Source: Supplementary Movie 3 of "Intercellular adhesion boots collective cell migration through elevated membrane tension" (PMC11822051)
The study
The authors make an artificial cell-cell adhesion molecule, Cph1-PM, a light-sensitive bacterial protein anchored in the plasma membrane with no direct link to the actin cytoskeleton. It binds between neighbouring cells under red light and releases under far-red light. They express it in MDA-MB-231 human breast cancer cells, which lack E- and N-cadherin and adhere weakly, and test what it does to cell migration.

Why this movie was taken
It follows individual cells in a wound-healing assay, where a confluent layer is scratched with a pipette tip. Nuclei were stained with Hoechst and tracked by software; the movie shows the tracks as coloured lines on black, not the cells. Left, far-red light (adhesion off); right, red light (adhesion on). In the related figure, track colour gives speed, from blue (2 nm/s) to yellow (7 nm/s); the movie also uses red, and its exact scale is not stated. The methods give one image every 10 min for 16 h; no clock is printed. The first frame has no tracks. White box, scale bar 100 µm.

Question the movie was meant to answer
How do individual cells around the wound move, in direction and speed, under each light?

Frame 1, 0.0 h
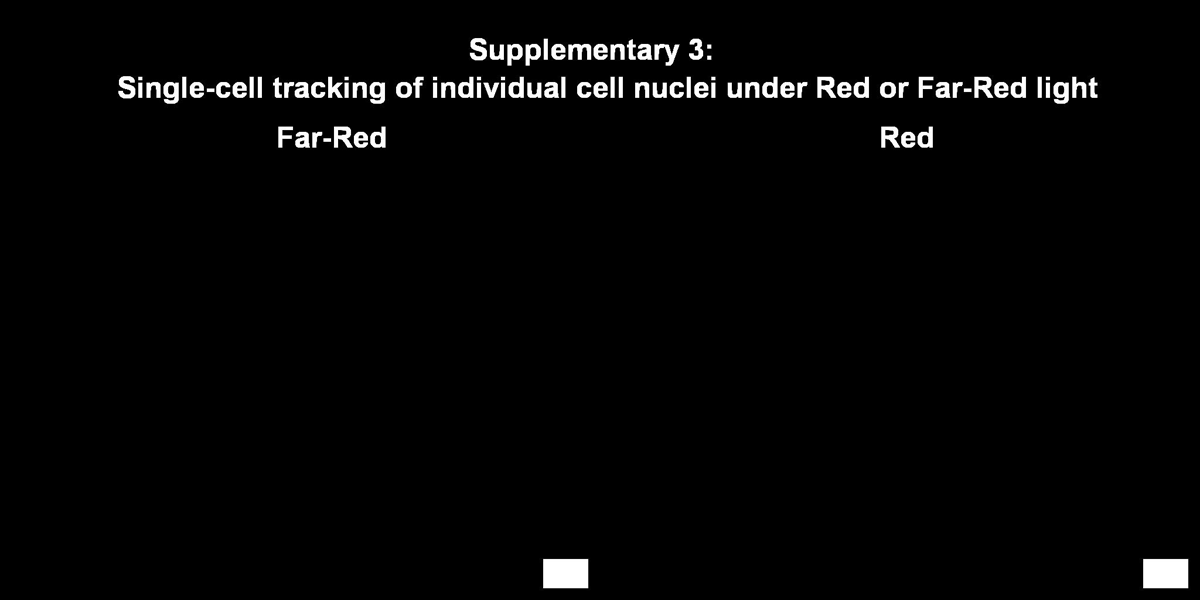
The system is a scratched sheet of MDA-MB-231 breast cancer cells, a mesenchymal-like line that crawls by actin-driven protrusion at the front, integrin grip on the substrate and myosin contraction at the rear. Lacking E- and N-cadherin, these cells hold their neighbours weakly. In cadherin-bearing epithelia, catenins tie the junctions to actin, so a cell's pull reaches those behind it and rows advance into a wound together. Cph1-PM supplies only the outer half of that arrangement: under red light the proteins on facing membranes bind, under far-red they release, and nothing couples them directly to actin. The experiment therefore asks whether sticking alone, without a built-in cytoskeletal link, changes how fast and how straight each cell moves toward the gap. Adhesion might align neighbours and carry followers along, or simply act as a drag; force could still pass indirectly through the membrane and cortex.

Scratching has removed cells from a strip, giving those at the margin free space and relieving their crowding. Both fields are still empty because a track needs displacement between successive nuclear positions, so the blank says nothing about cell number, wound position or motility. The far-red population serves as the weakly adherent comparison.

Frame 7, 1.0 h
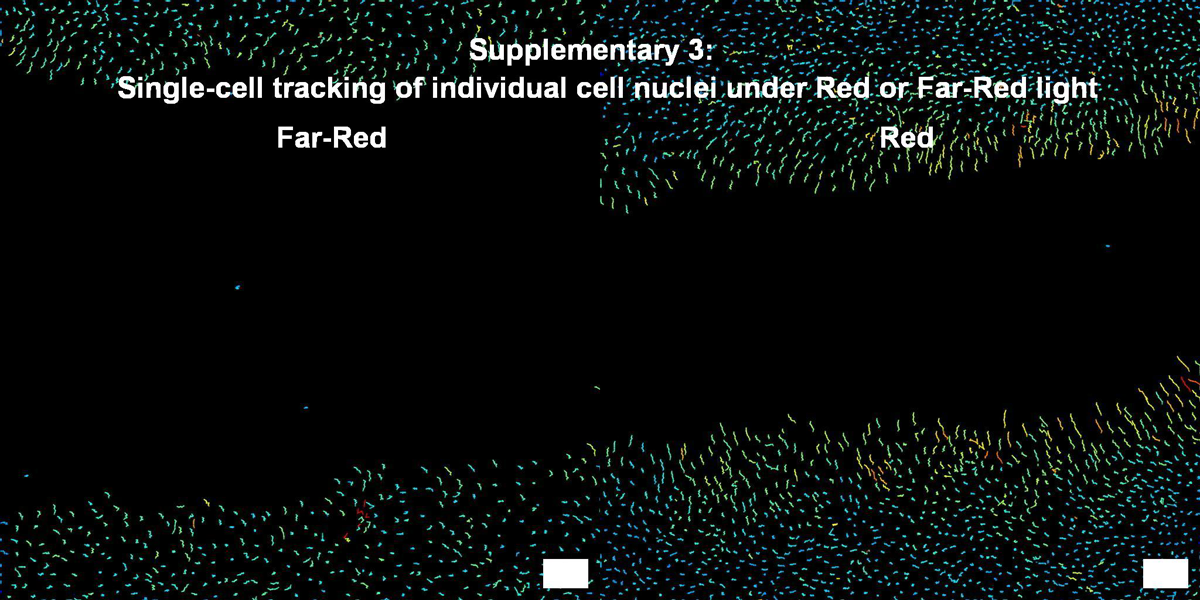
Cells at the wound margin are already moving into the free space, and within the first hour they do so faster and more in parallel under red light. There, the front rows lay down long, fairly straight tracks pointing into the gap, with speed falling to slow, short, mixed-direction movement deeper in the sheet. The aligned band is several cells deep, so followers move with leaders. Probably each cell crawls on its own integrin grip while Cph1-PM bonds pass pulls through membrane and cortex and keep neighbours aligned.

Under far-red, some margin cells head into the gap, but their tracks are shorter and neighbours agree less; speed changes little with depth, as expected of weakly coupled crawlers.

The red sheet is also denser and its gap narrower from the first tracks, so crowding could push margin cells outward and slow those inside; adhesion is not yet the only explanation.

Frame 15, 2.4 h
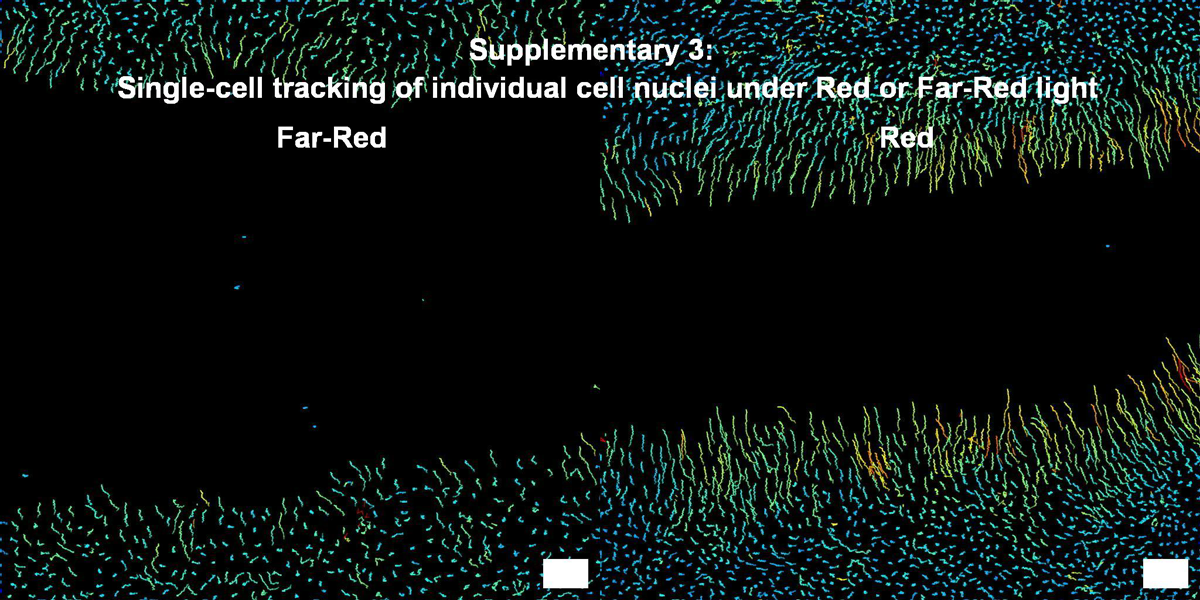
Under red light the advance has spread to deeper rows: several cell rows behind each margin, in the upper and lower sheets alike, followers now have clear tracks parallel to the leaders'. Most leaders extend steadily by roughly 25-35 µm, about 5-7 nm/s, without an obvious surge. Where the margin curves, neighbours turn together and head obliquely into the space, so direction follows the local free edge. Cells more than about 300 µm in still barely travel, so the sheet is probably stretching as its front outruns its interior.

In other scratched sheets, including mammary tumour cells, coordinated motion spreads backward from the wound [PMC4109844], and in MDCK layers this has been modelled as advancing cells pulling on followers, which then polarise [PMC5990758]. Cph1-PM bonds could transmit such a pull here. However, slow cells also need longer for a net direction to emerge from their jitter, so the deepening may not yet be a true travelling wave.

The far-red cells are less uniform than I implied: parts of the upper sheet now move in locally parallel streams, while the lower sheet's interior remains short and mixed. Free space and crowding can therefore align cells somewhat without Cph1-PM binding.

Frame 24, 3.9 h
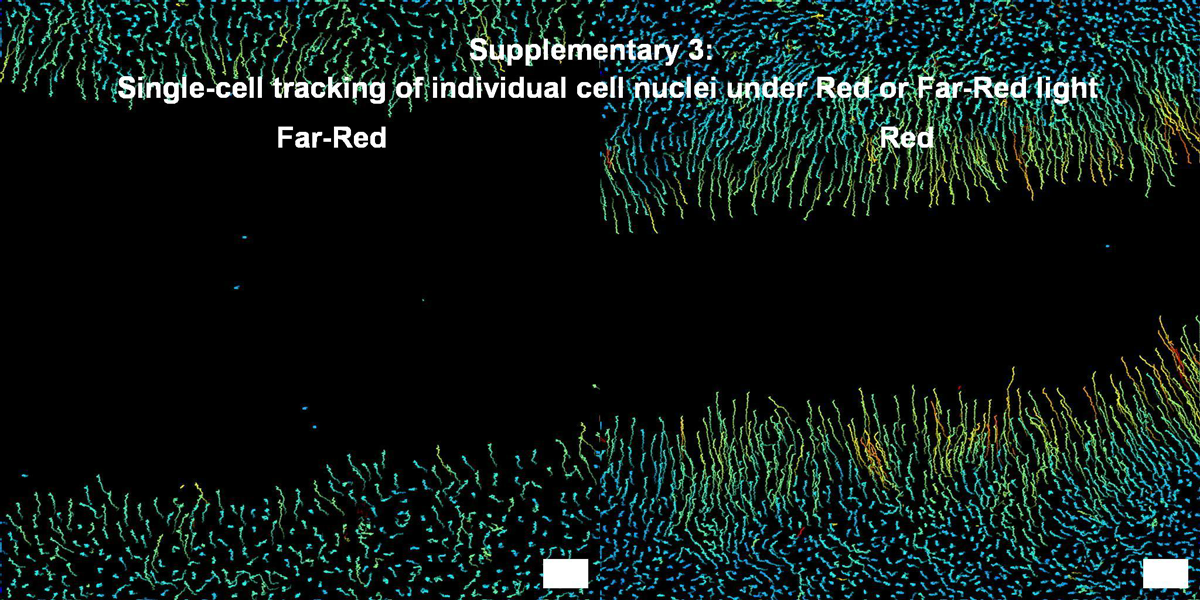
Under red light the sheet keeps advancing as a coherent front and recruits followers farther back: cells 200-300 µm behind either margin, which wandered at first, now mostly head for the gap. Over equal time windows their heading still sharpens, so this is a real backward spread of direction, not merely slow tracks growing legible. Most leaders gain 27-35 µm in 1.5 h, near 6 nm/s and much as before, with some of the lower ones gaining 40 µm. Even the leader slightly ahead of its neighbours does not break away. Persistent protrusion into free space probably drives this, with Cph1-PM contacts limiting how far neighbours drift apart.

Far-red margin cells gain only about half as much, near 3 nm/s. Yet their interior cells are not immobile: their track colours indicate mean speeds equal to or above those deep in the red sheet, but they curl and gain little ground. Their deficit is therefore largely in persistence and coordination, though lost nuclei can also shorten tracks. Slower red interior cells fit adhesive restraint, but their greater density could produce the same jamming.

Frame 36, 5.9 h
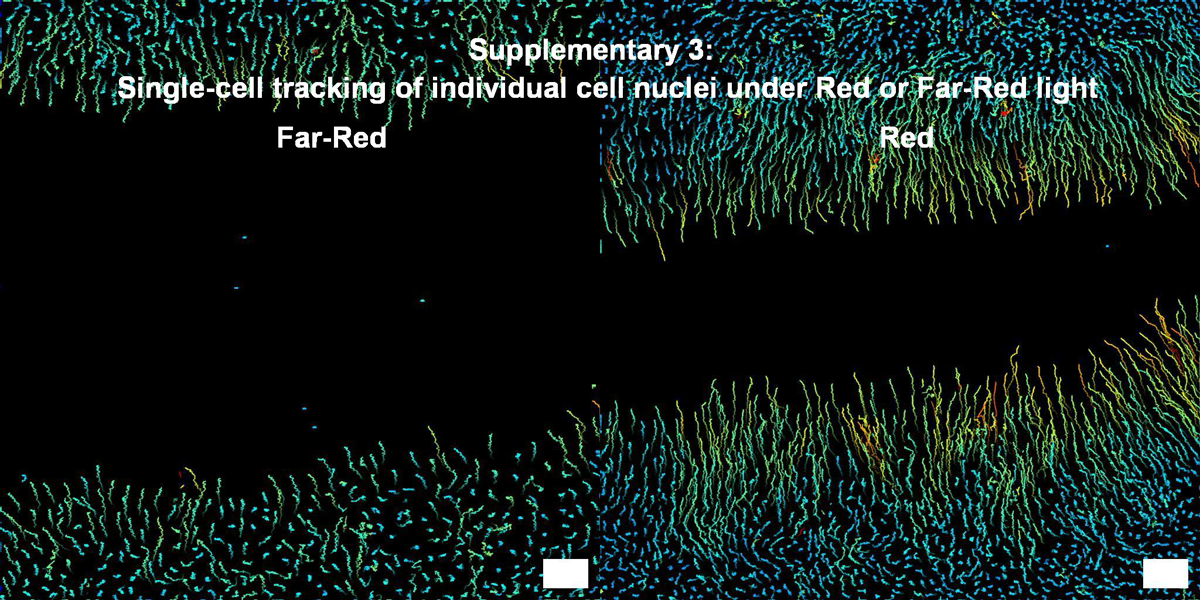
Under red light the main change is now deep in the sheet: cells 200-400 µm behind the margins move faster and straighter toward the gap, while the leaders hold nearly the same pace. Most leaders gain 33-45 µm in 2 h, about 5.5 nm/s against nearly 6 before, a decline too slight to lean on yet. The interior is thus catching up with its front, as expected if followers are pulled by, or given room by, the rows ahead. Each track appears to keep one colour throughout, so changes of speed must be read from displacement.

Far-red margin cells have not slowed either: most gain 16-27 µm, still near 3 nm/s. Their interior is also changing, since cells 200-300 µm back now drift toward the gap where they had no shared heading. Backward spread of direction therefore does not require Cph1-PM binding, though it comes later and stays weaker here.

Adhesion does not clamp every red cell to its neighbours: one upper leader covers about 65-70 µm and pulls ahead of its row, and another bends sideways as it advances. Such slippage suits reversible bonds that let cells rearrange, and it qualifies my claim that no leader breaks away.

Track tails fade after about 5 h, so the many shorter far-red interior tracks reflect little recent displacement, although interrupted tracking could contribute.

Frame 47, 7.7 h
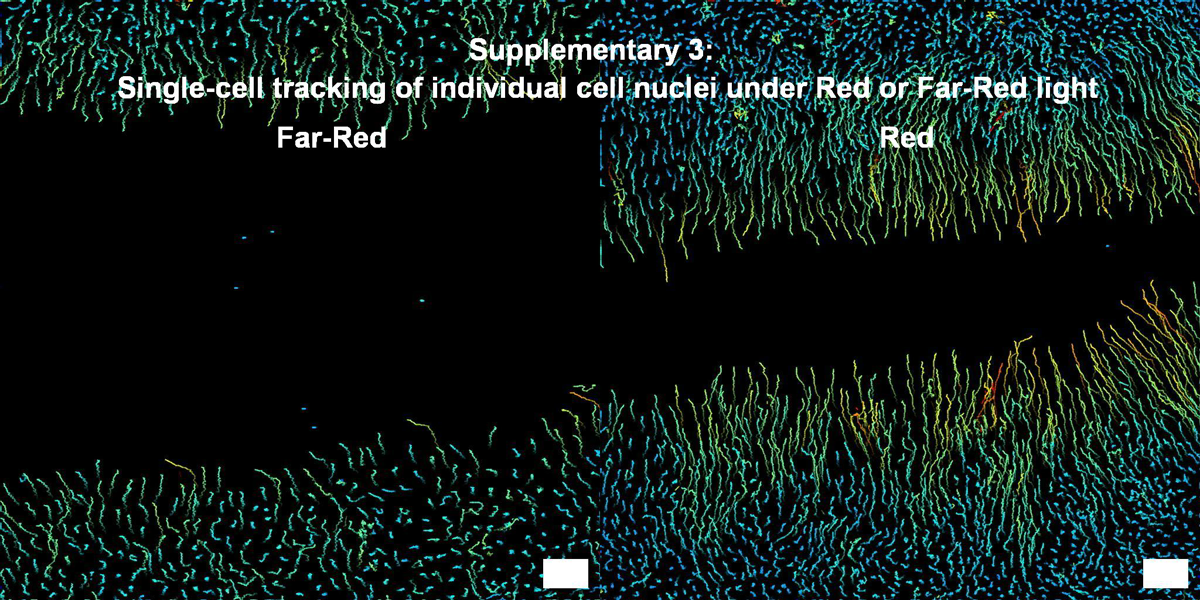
Red-light cells still close the gap as a sheet, but their leaders are now slowing: most gain 26-37 µm in 1.8 h, about 4.7 nm/s, while rows 200-400 µm back hold or slightly raise their speed. The front and its followers are therefore moving more nearly together. The opposing fronts are still well over 100 µm apart in nuclear position, so collision does not explain the slowing; probably the early wound response or the relief of crowding is fading. Persistence shows in how the margin handles an outlier. The bent lower leader veers along the free edge while the cells beside it keep heading inward and partly close its lead. Its neighbours may be holding it through Cph1-PM bonds, but a spontaneous turn in its own protrusion would look the same.

Far-red margin cells gain roughly 13-22 µm, near 2.7 nm/s, so even the slower red leaders usually outdo them. Several fast lower-margin cells spend their motion sideways along the wound. The interior is no longer directionless: cells 100-300 µm back drift inward at about 1.4-2 nm/s, yet neighbours agree less than under red light. These cells can crawl and can find the gap; what they lack is a tightly shared, fast advance, although their lower density still complicates crediting adhesion alone.

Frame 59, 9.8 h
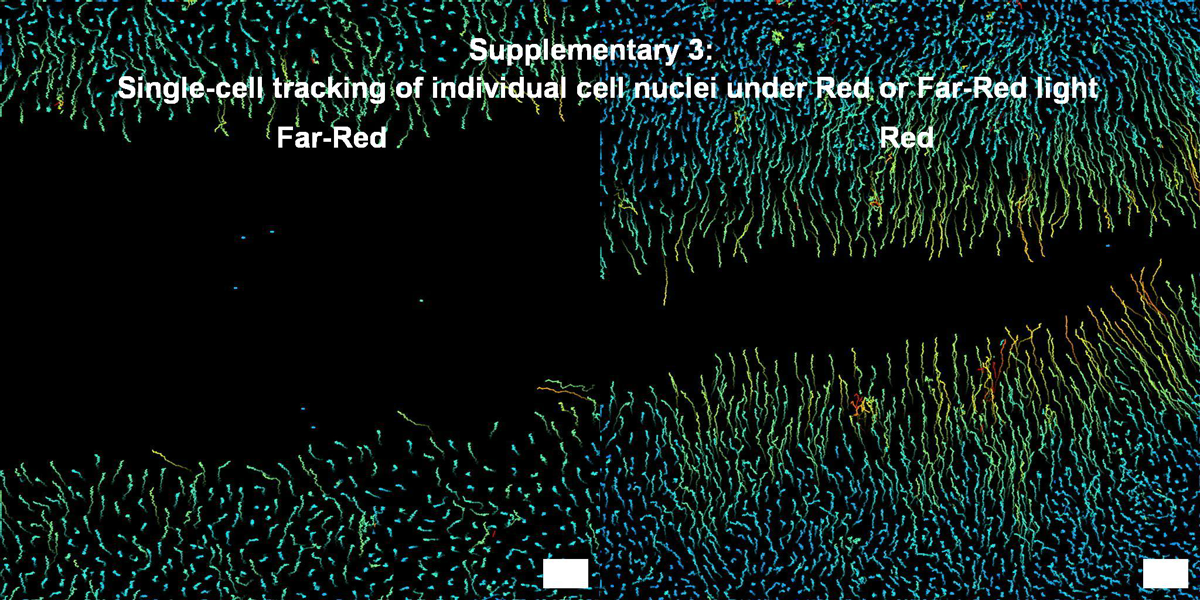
The red-light sheet keeps advancing as its opposing fronts draw close, but its leaders continue to slow gently. Most gain 27-38 µm in 2.0 h (about 4.4 nm/s), while cells 100-200 µm back move at 3.6 nm/s, so the advance is now shared almost evenly across the front rows. Where the lower front has come farthest, nuclei across the gap are only about 60 µm apart. Those cells have not slowed more than the rest, so free space still directs their protrusion. The bent leader has been absorbed as the row beside it catches up, which fits reversible Cph1-PM contacts that allow slippage while the front stays together. A few fast red-light cells behind the lower margin zigzag without net progress; they may be squeezing between neighbours, but mistaken nuclear links would look similar.

Far-red margin cells gain mostly 12-22 µm, leaving a gap of about 740 µm. Two lower-margin cells run side by side along the wound, one covering roughly 75-80 µm (about 10 nm/s). Speed is thus available without adhesion, but is not reliably directed inward. That pair, and the fair agreement between neighbours along the rest of the far-red margin, show that cells can align without Cph1-PM binding.

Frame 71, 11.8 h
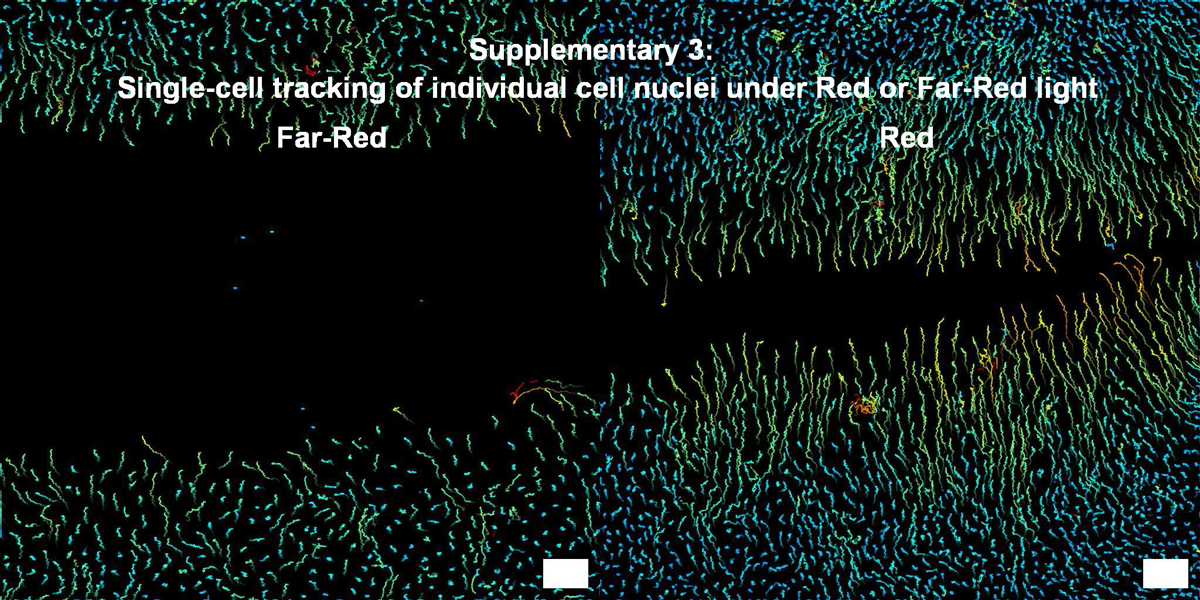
The most advanced red-light leaders stop crossing the gap head-on as the opposing cells come near. Where the fronts are closest one lower leader hooks round on itself at about 10.3 h, with the facing nucleus still some 40-55 µm away, and several beside it bend along the wound; by now the closest opposing nuclei are only about 30 µm apart. That is close to the spacing within the dense sheet, so the cells very probably touch, and the earlier turns may be contact inhibition of locomotion between overlapping lamellipodia, although nuclear tracks cannot show it. A nucleus-like object that lay still in the gap from the start begins to shift once upper nuclei come within about 25 µm, so cell bodies probably reach at least that far ahead. If the fronts have met, Cph1-PM should also bind across the gap, yet the cells keep moving sideways rather than locking in place.

Where the gap is still wide, red-light leaders hold their inward heading but slow further, mostly gaining 20-30 µm in 2 h (about 3-4 nm/s), so contact is not the whole reason. The isolated upper leader has almost stopped while the row behind it advances, or its nucleus has been lost.

Far-red margins gain about 10-25 µm, leaving roughly 700 µm open. The sideways pair curves back toward its own sheet, so even fast cells there contribute little to closure.

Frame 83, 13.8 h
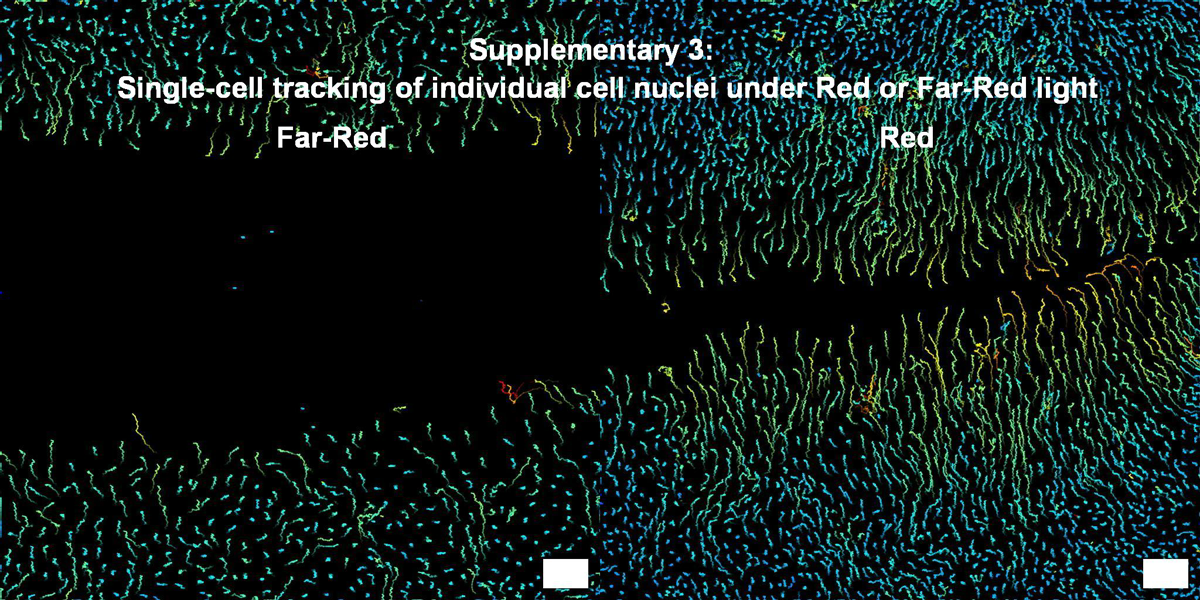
Where the red-light fronts are closest, lower leaders now turn sideways together and run tens of micrometres along the narrowing gap toward its open part, while the upper leaders facing them barely gain. Their neighbours down the margin lean the same way. This fits contact inhibition redirecting protrusion into the remaining space, with Cph1-PM contacts possibly helping neighbours turn together. Several opposing nuclei lie 25-30 µm apart, about as close as neighbours within one sheet, so contact is very likely. Because some cells there keep moving at 4-5 nm/s, adhesion has not locked the meeting fronts. Elsewhere, red-light leaders still head inward, mostly gaining 15-25 µm (about 2-3.5 nm/s).

The isolated upper leader's nucleus was not lost: its track now curls in place as the row behind approaches. Free space alone evidently does not sustain its advance. Losing its neighbours may matter, but a lower margin cell with neighbours on both sides has also stalled and curled, so isolation cannot be the only cause.

Most far-red margin cells gain about 10-20 µm. One lower cell moves out alone by roughly 50 µm without its neighbours following. It is the same cell that earlier ran along the margin, and it has kept up 5-7 nm/s for some 10 h while turning inward, so a cell can be persistent without Cph1-PM binding. The fast sideways cell now zigzags locally, so motility does not guarantee direction.

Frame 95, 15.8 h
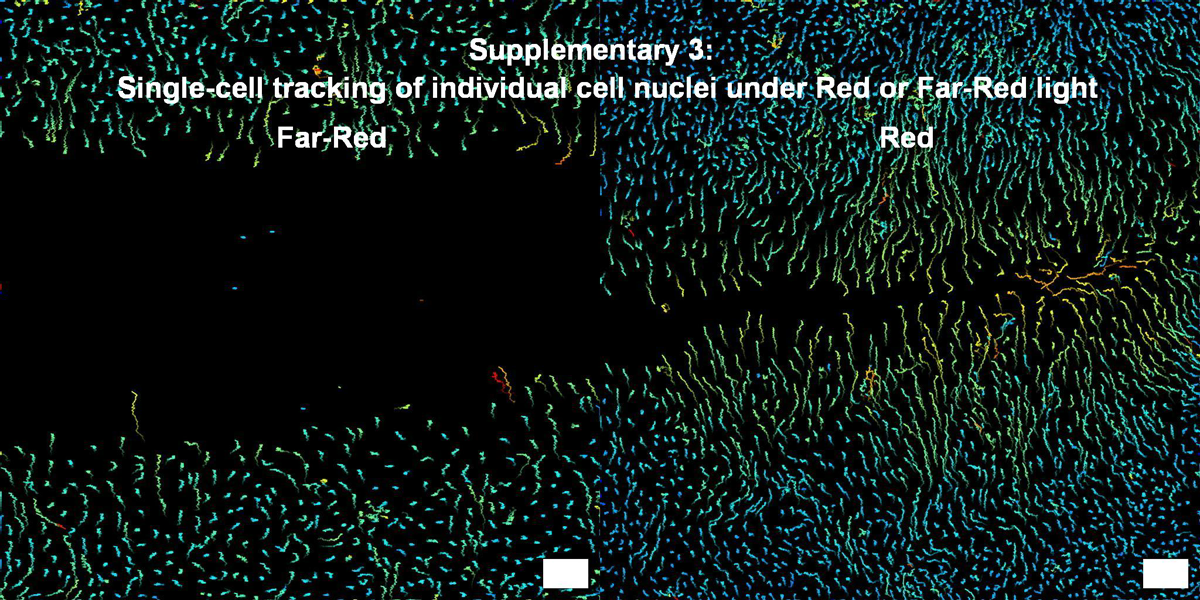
The closest red-light fronts have now effectively merged. Seven pairs of opposing nuclei lie within 30 µm, the spacing of neighbours inside a sheet, and one upper leader has slid past a lower one with their nuclei only about 25 µm apart at the time, much stronger evidence of contact than before. Nearly all nuclei along the seam drift toward the open space, and several of them are among the fastest in the field, covering 30-50 µm (4-6 nm/s), while the rest move at an ordinary pace. Cph1-PM binding, now presumably possible across the seam, does not arrest them, perhaps because its weak, reversible bonds let cells slide. Where a gap remains, red-light leaders still head inward, mostly gaining 10-25 µm (roughly 1.5-3.5 nm/s), so the long slowing continues even ahead of contact. The row beside the isolated upper leader has nearly caught it.

Far-red margin cells mostly gain 10-20 µm, under 2 nm/s, leaving roughly 640 µm open. The lone lower cell advances another 50 µm, about 7 nm/s, with no followers, while some fast upper cells veer sideways. Adhesion thus seems to favour shared, directed advance more than the motility of single cells, although red's greater density and narrower starting gap remain confounders.

